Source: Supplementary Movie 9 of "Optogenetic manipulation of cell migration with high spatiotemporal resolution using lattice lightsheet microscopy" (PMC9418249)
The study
The authors add a light-stimulation beam to a lattice lightsheet microscope, so that light-sensitive proteins can be switched on in a chosen part of a living cell while the cell is imaged in 3D.

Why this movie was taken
It is the long recording with repeated stimulation. A cultured cell (U2OS, human osteosarcoma, the only line described) expresses EGFR fused to CRY2olig, which clusters under blue light, and three copies of the red fluorescent protein mApple. The signal shows where the fusion protein is; the single colour scale appears to run from dark red (dim) to white (bright). Each frame is a raw maximum intensity projection of a 3D stack imaged at 560 nm. Stimulation with a 488 nm Bessel fan (1 nW) on one area of the cell starts at time 0, stack 60; that area is not marked in the frames seen. Stacks are 6 s apart at first, later about 1 min; the printed clock runs from -6 to 402 min. The sample was repositioned every 20–30 min to keep the cell in view, so sudden shifts of the whole field are not cell movement. No scale bar is visible.

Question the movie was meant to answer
What happens to the cell's shape, position and EGFR signal before and during local blue-light stimulation over several hours?

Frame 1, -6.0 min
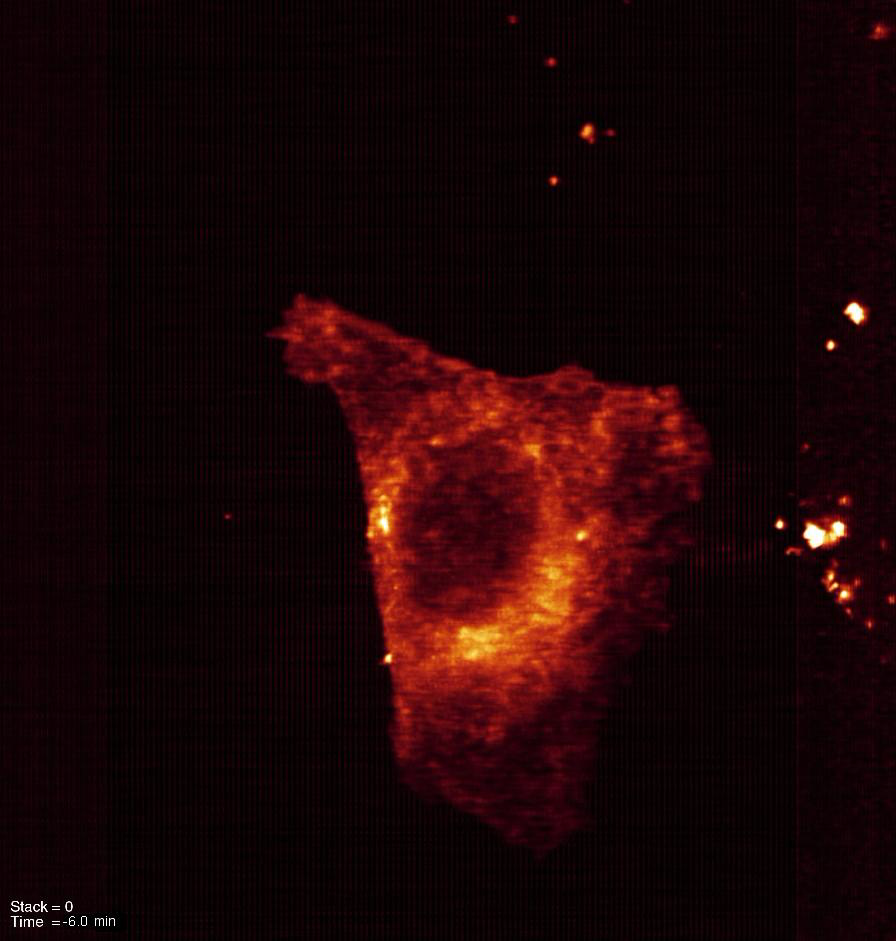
This U2OS cell carries an EGFR that can be clustered by light instead of by its ligand. Normally, EGF pairs receptors at the plasma membrane so that their kinase domains phosphorylate one another, which recruits adaptors that feed Ras-ERK, PI3K and Rac signalling, drives actin protrusion and sends receptors into endosomes. Here CRY2olig should gather the receptors under blue light and may start the same chain without EGF. The mApple tag reports where the fusion protein is, not whether it is active. The experiment asks whether activating receptors in one area can reshape or steer the whole cell.

Six minutes before stimulation, the cell is well spread and the 560 nm imaging light should leave CRY2 largely unactivated. The fusion protein covers the thin periphery, as expected for a membrane receptor, and is concentrated around a dark nucleus that excludes it, probably in ER, Golgi and endosomes, although the projection also brightens thicker regions. A few bright puncta may be endosomes or pre-existing clusters. The cell extends a narrow arm with a spiky tip and two broader, thin lobes; the smooth, slightly concave edges between them suggest contractile tension between adhesions. No single front dominates, and one frame cannot show whether the cell is migrating.

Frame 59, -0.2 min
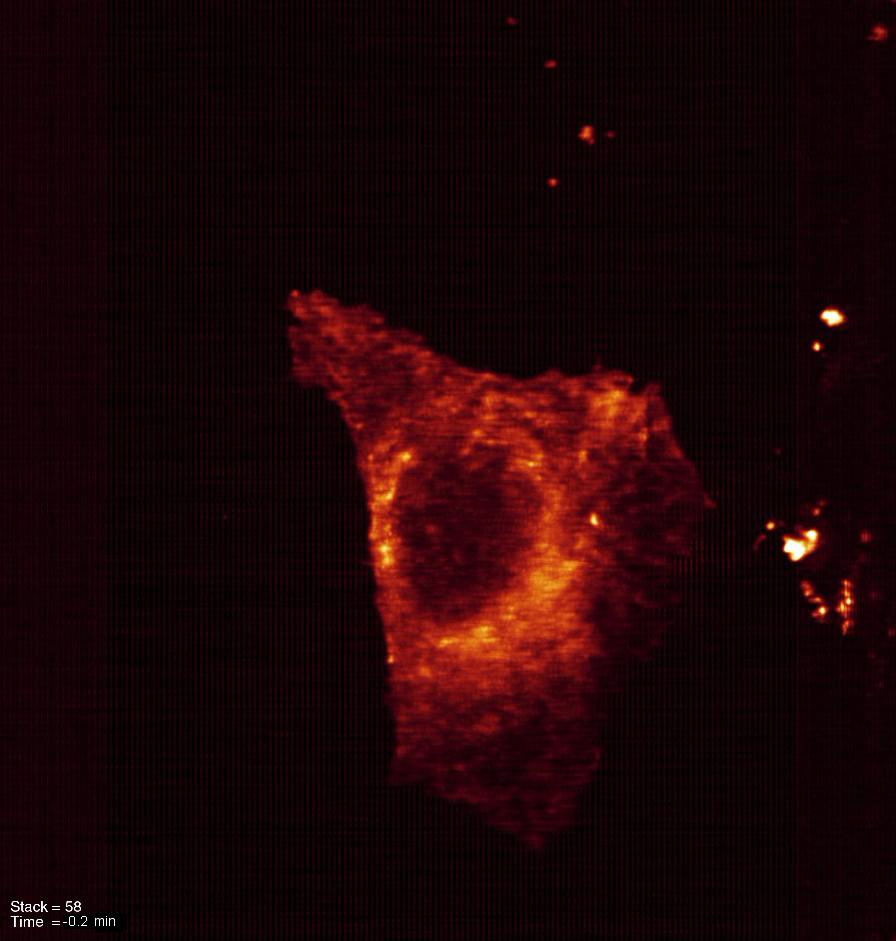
In the last six minutes before the printed stimulation time, the cell keeps remodelling its edges without going anywhere: the nucleus and the lower lobe barely shift, while the lobe on the nucleus's other side changes most. Its rounded margin gradually becomes straighter and more angular, its upper corner draws in, and brighter streaks gather behind it. Membrane folding or ruffling as the edge pulls back would explain those streaks, since stacked membrane carries more receptor per projected area; actin is not labelled, so this is inference. The narrow arm also loses its spiky tip and withdraws slightly, probably through ordinary protrusion-retraction turnover.

Bright puncta beside the nucleus appear at different positions, consistent with moving endosomes, though the sampling is too sparse to follow any one of them. EGFR fusion protein in the arm stays at about 0.55–0.7 of the level around the nucleus with no clear trend, and no widespread clusters form, so 560 nm imaging causes no obvious CRY2olig clustering. One caution concerns the baseline: a companion movie of this same recording draws the blue beam across the arm's base and the lobe's upper corner from about -4 min, so the certain unstimulated period may be only 2 min, and the lobe's change could include an early response. Later edge changes must exceed this activity, or favour one side persistently, to be credited to blue light.

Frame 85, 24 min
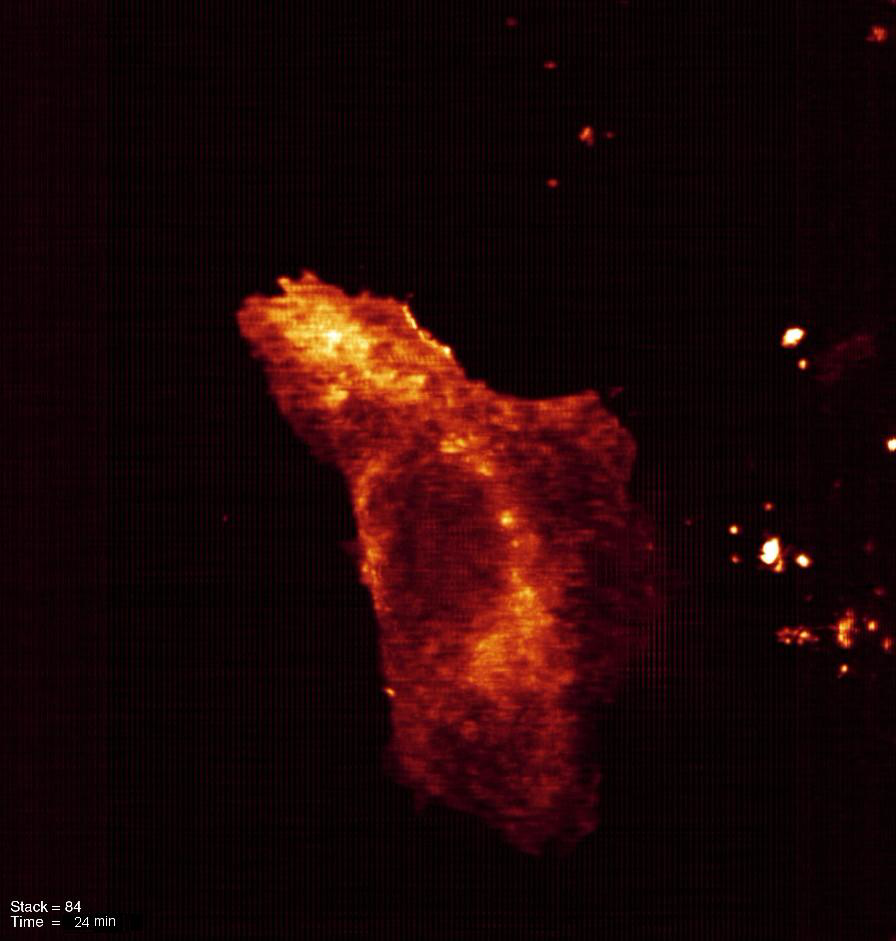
The cell is becoming polarised: after stimulation starts, its narrow arm turns into a broad, receptor-rich protrusion while the lobe on the nucleus's other side shrinks to about half its area. Receptor moves before shape does. Relative to the zone around the nucleus, EGFR signal in the arm rises steadily from the first 2–4 min, is about 1.4-fold by 6 min and roughly threefold by 24 min, whereas the arm's area barely changes until 8–10 min and then grows by about 70%. The nucleus shifts slightly toward the arm and narrows, while the lower lobe stays anchored. This one-sided change exceeds the earlier edge turnover.

The arm is the stimulated area: a companion movie of this cell marks the beam across it, just behind its tip. CRY2olig clusters after a one-second pulse in other cells (PMC5482817) and could trap EGFR diffusing into the beam; gradual capture would give this smooth rise, and clustered receptors could then drive Rac- and Arp2/3-dependent protrusion, though no signalling is measured. Dimming around the nucleus fits redistribution, but bleaching and a changing display stretch also contribute.

The arm's patchy signal and the bright rim on its flank could equally be thickened, ruffled membrane. Blue light can also brighten mApple-based sensors, but that alone would not move the edge.

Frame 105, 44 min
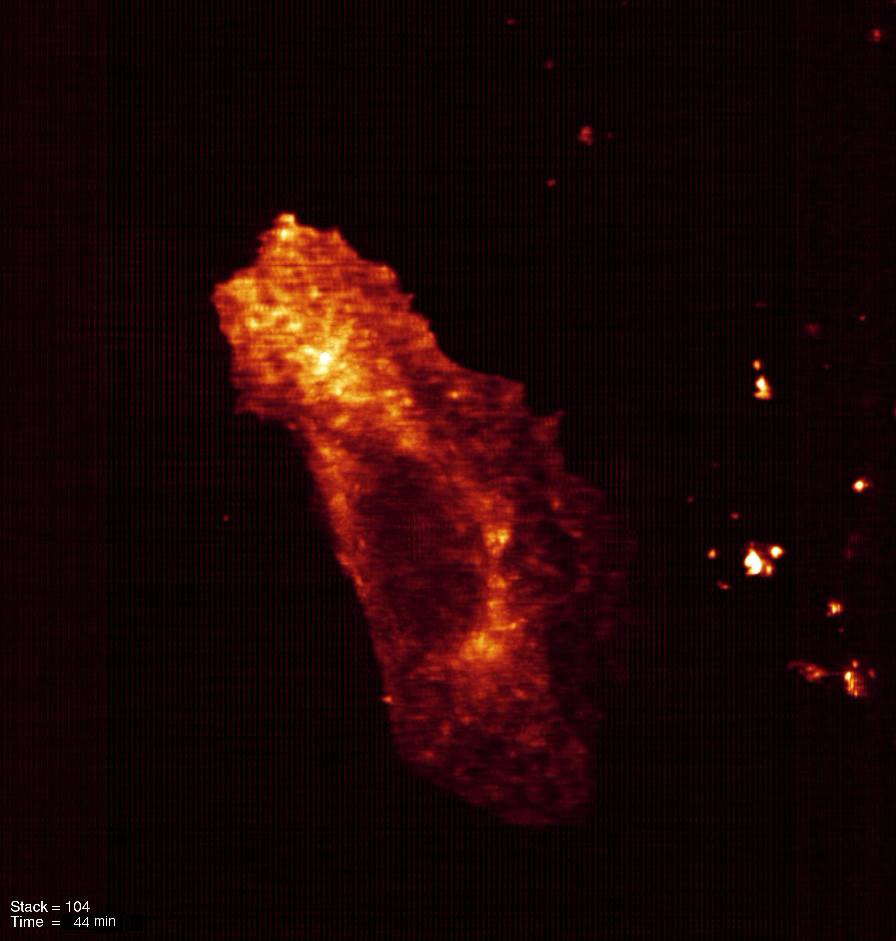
The cell is turning its early, one-sided response into a front-rear axis. The arm extends mainly between 24 and 31 min, pauses, then advances again by 41 min into a broad, jagged lamella. Repeated actin protrusion and adhesion could produce such steps, but the largest one, between 30 and 31 min, falls where the beam was re-aimed and a few minutes were probably not counted, so it need not be a burst. In the companion movie the beam is moved forward with the arm's tip, so stimulation follows the front. Meanwhile the lobe beside the nucleus retracts, leaving short spikes that may be retraction fibres. The lower end pulls in slightly and smooths, while the nucleus moves only a little toward the arm. Contraction and limited membrane supply could link front growth to these losses, but the cell is still stretching more than it is translocating.

EGFR fusion protein stays enriched in the arm: the margin under the beam is about 2.3 times as bright as the other margins by 41 min. It now also gathers nearer the arm's nuclear base, where a bright focus persists from about 37 min. It may be endocytosed receptor or a recycling compartment, but could also be a cluster in thick cytoplasm. The bright flank rim comes and goes and is absent by 44 min, favouring a transient ruffle over stable receptor capture at that spot.

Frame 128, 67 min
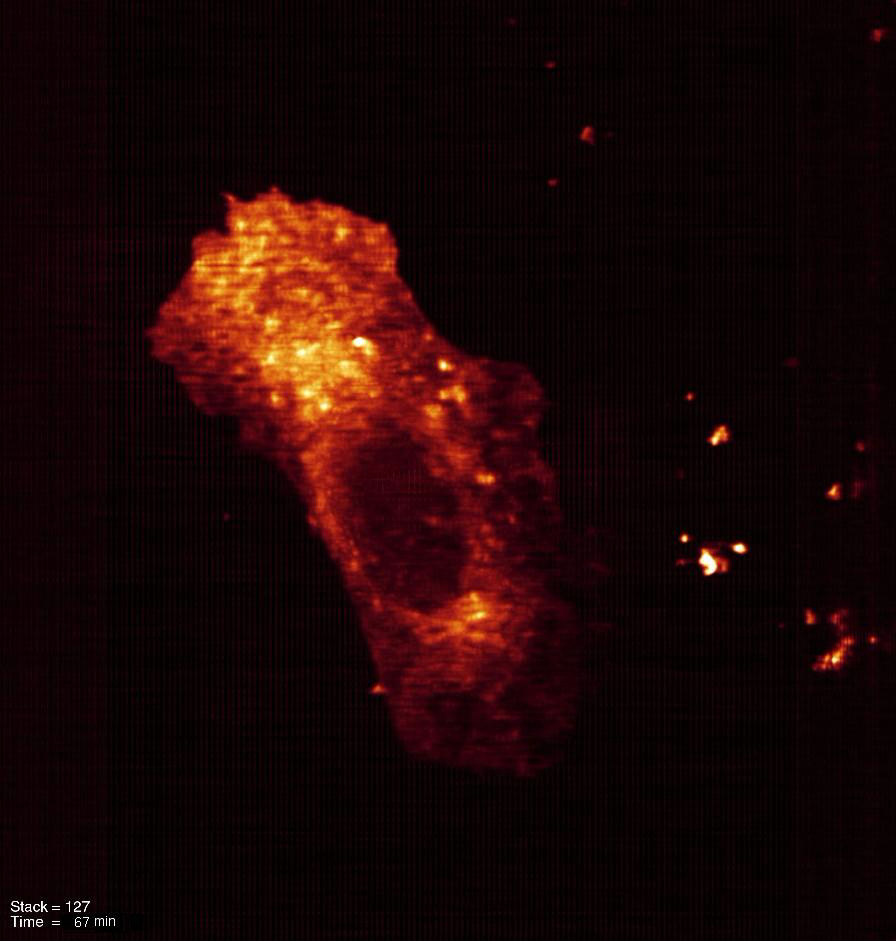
The cell has moved from stretching to translocating: front, nucleus and rear now all shift the same way, while specks on the substrate stay put. The front advances mostly by about 56 min, then spreads sideways into a fan through 67 min. The rear pulls in early and again near 59 min, and the lobe beside the nucleus shrinks further. Such stepwise retraction fits adhesions releasing under actomyosin tension, probably with Rac-driven protrusion ahead, though neither is labelled.

A companion movie moves the beam forward again at about 51 min and still shows it across the front near 65 min, where the margin is about 2.3 times as bright as the unlit margins. Sustained local capture and signalling would fit, but the beam is being aimed at the front, thicker or folded membrane there would also look bright, and there is no unstimulated control. The focus at the front's nuclear base loses its distinct identity by about 56 min, arguing against a fixed cluster. Larger bright puncta and short elongated bodies appear beside the nucleus from about 52 min and change position. They are probably endosomes carrying internalised receptor, although macropinosomes or lysosomes retaining mApple would look similar.

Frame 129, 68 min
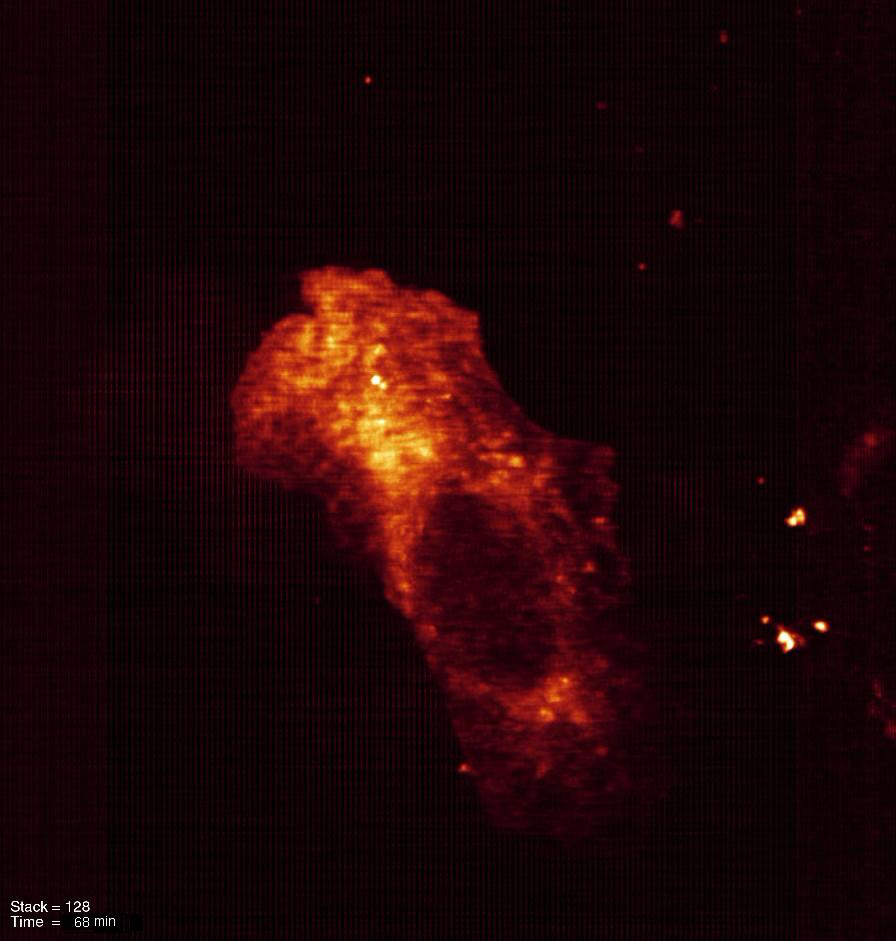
The cell is refining its front rather than taking a step: nearly all of the displacement is repositioning, since small substrate specks and cell shift together, leaving the nucleus and the rear-flank spike almost in place among them. The companion movie shows the beam across the front both shortly before and within about 20 min after this repositioning, so stimulation was probably re-aimed with the cell; its clock also suggests that repositioning took longer than the single minute printed here.

In this step the front smooths its spikes and fills out along the flank away from the retracting lobe, where a dim margin replaces the pointed corner. Thin lamellipodial protrusion, probably branched actin filling between leading points, would do this in a few minutes. The retracting lobe turns more angular and perhaps draws in slightly.

EGFR fusion protein remains concentrated in the front and its nuclear base, but the puncta are rearranged, with one bright pair now farther forward. Rapid endosome transport could explain this, but the gap prevents tracking. The fainter rear and softer puncta may reflect changed illumination or focus, so they are not evidence of receptor loss.

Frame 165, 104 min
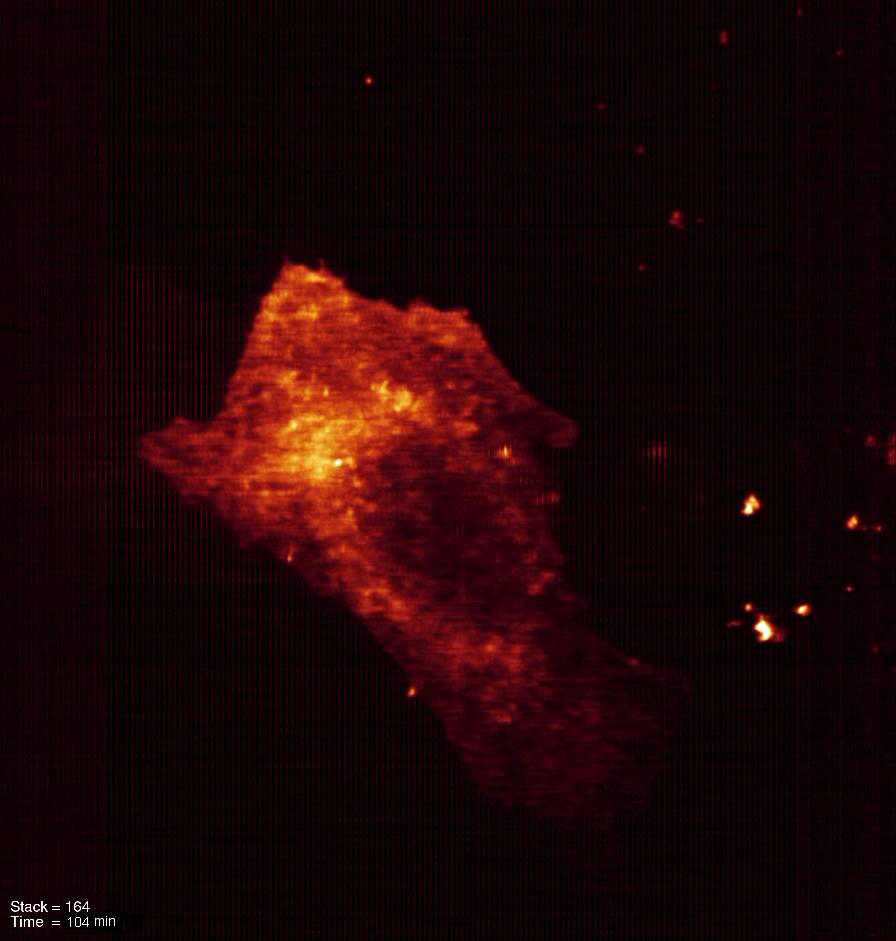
The cell is turning and hauling its body forward rather than pushing its old front farther. Against fixed substrate specks, the front's leading corner gains almost no ground, apart from a brief poke near 92 min. Its flank away from the retracting lobe spreads slowly until 86 min, then sharpens by 92 min into a side protrusion that keeps extending. The companion movie places the beam on the old front near 84 and 104 min, with the side protrusion well outside it. The growing edge is therefore the unlit one, and a competing, spontaneously active actin front, or a signal spreading from the lit region, is the likelier cause. By 104 min this unlit protrusion has only about half the EGFR signal of the stimulated front. Straightened margins on both sides suggest tension between new adhesions.

The nucleus follows, mostly after 86 min, probably pulled by actomyosin or microtubule forces. The rear end scarcely moves, leaving a longer tail, so the full translocation seen by 67 min has given way to stretching again.

The bright EGFR-rich hub keeps pace, staying between nucleus and front and shifting toward the new protrusion. Golgi or recycling endosomes reorienting would fit, more than a fixed surface cluster. A bright punctum, probably one endosome, ends beside it, consistent with inward transport.

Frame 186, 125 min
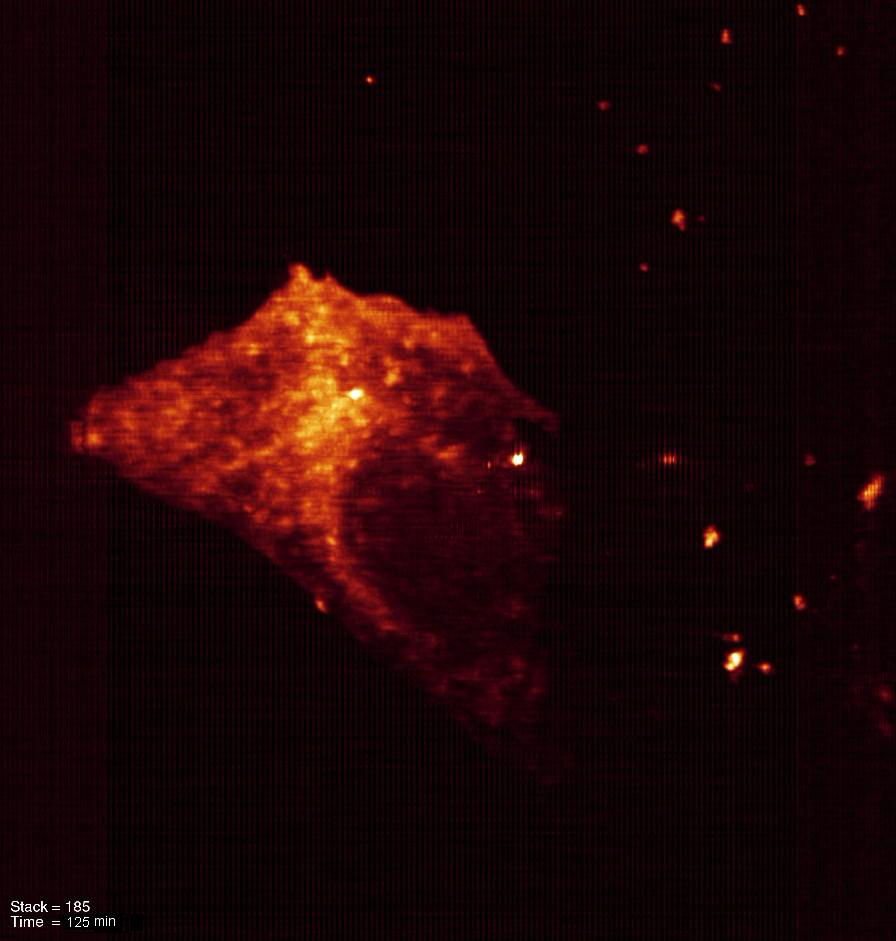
The cell stays stretched while its unlit side protrusion grows and the old front stalls. The side protrusion extends fastest between 104 and 111 min, then its tip lies against the edge of the imaged volume, so its apparent pause cannot be trusted. From 114 to 118 min a rounded sheet fills the notch between it and the old front, probably by branched-actin growth bridging the two. The old front's corner narrows and, despite a brief poke near 118 min, gains no lasting ground, although the companion movie keeps the beam across it near 109 min. The cell is therefore veering toward its unlit side, so local light does not by itself dictate direction here.

The long tail narrows slightly but holds its ground until 110 min. Its outer part then vanishes in a single stack, in which substrate specks also brighten and new ones appear; this is almost certainly a shift of the imaged depth, not rear release. A bright spot on the straight flank is carried steadily forward, so that margin is probably being dragged along.

The nucleus edges toward the new side and looks rounder. The EGFR-rich hub, however, now stretches back toward the old front, weakening my earlier suggestion that it was reorienting toward the new protrusion. Its bright punctum, if one object, shuttles rather than settling, as a motor-driven endosome could.

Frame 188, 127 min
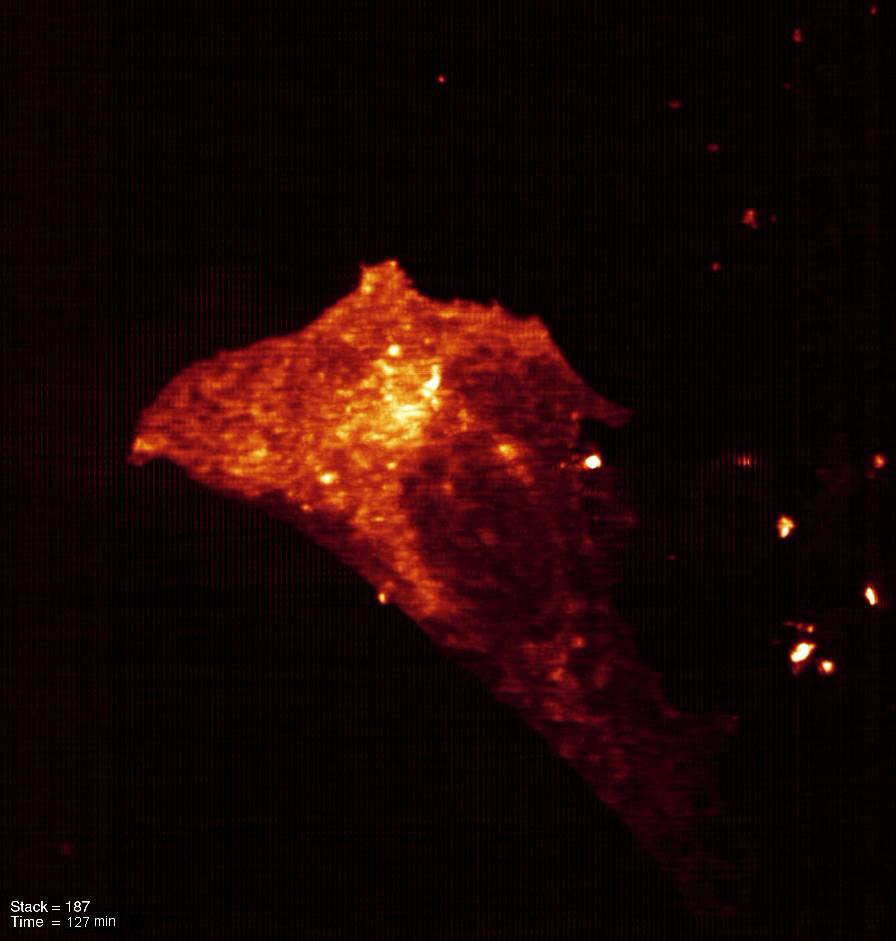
The cell is still stretched along its full length, with its rear anchored while the front reshapes. The long tail and its outer corner are in view again at 126 min and hold position relative to substrate specks through 127 min. Regrowing that much broad tail at once is implausible, so it was there throughout, outside the imaged depth; the rear adhesions have not yet failed.

The side protrusion's tip clears the edge of the imaged field by 127 min. It has gained little ground, but its margin facing the old front fills out and ends in a rounded edge with a small hooked corner. This fits thin lamellipodial spreading around persistent adhesions. The old front, which the companion movie shows under the beam at about this time, keeps a small, broader nub, while the nucleus hardly moves.

EGFR-rich puncta look sharper across the front, and one beside the nucleus becomes elongated and curved. Endosomal tubules or touching endosomes would fit, but restored focus probably explains the apparent gain in puncta, so it is not evidence of new clustering.

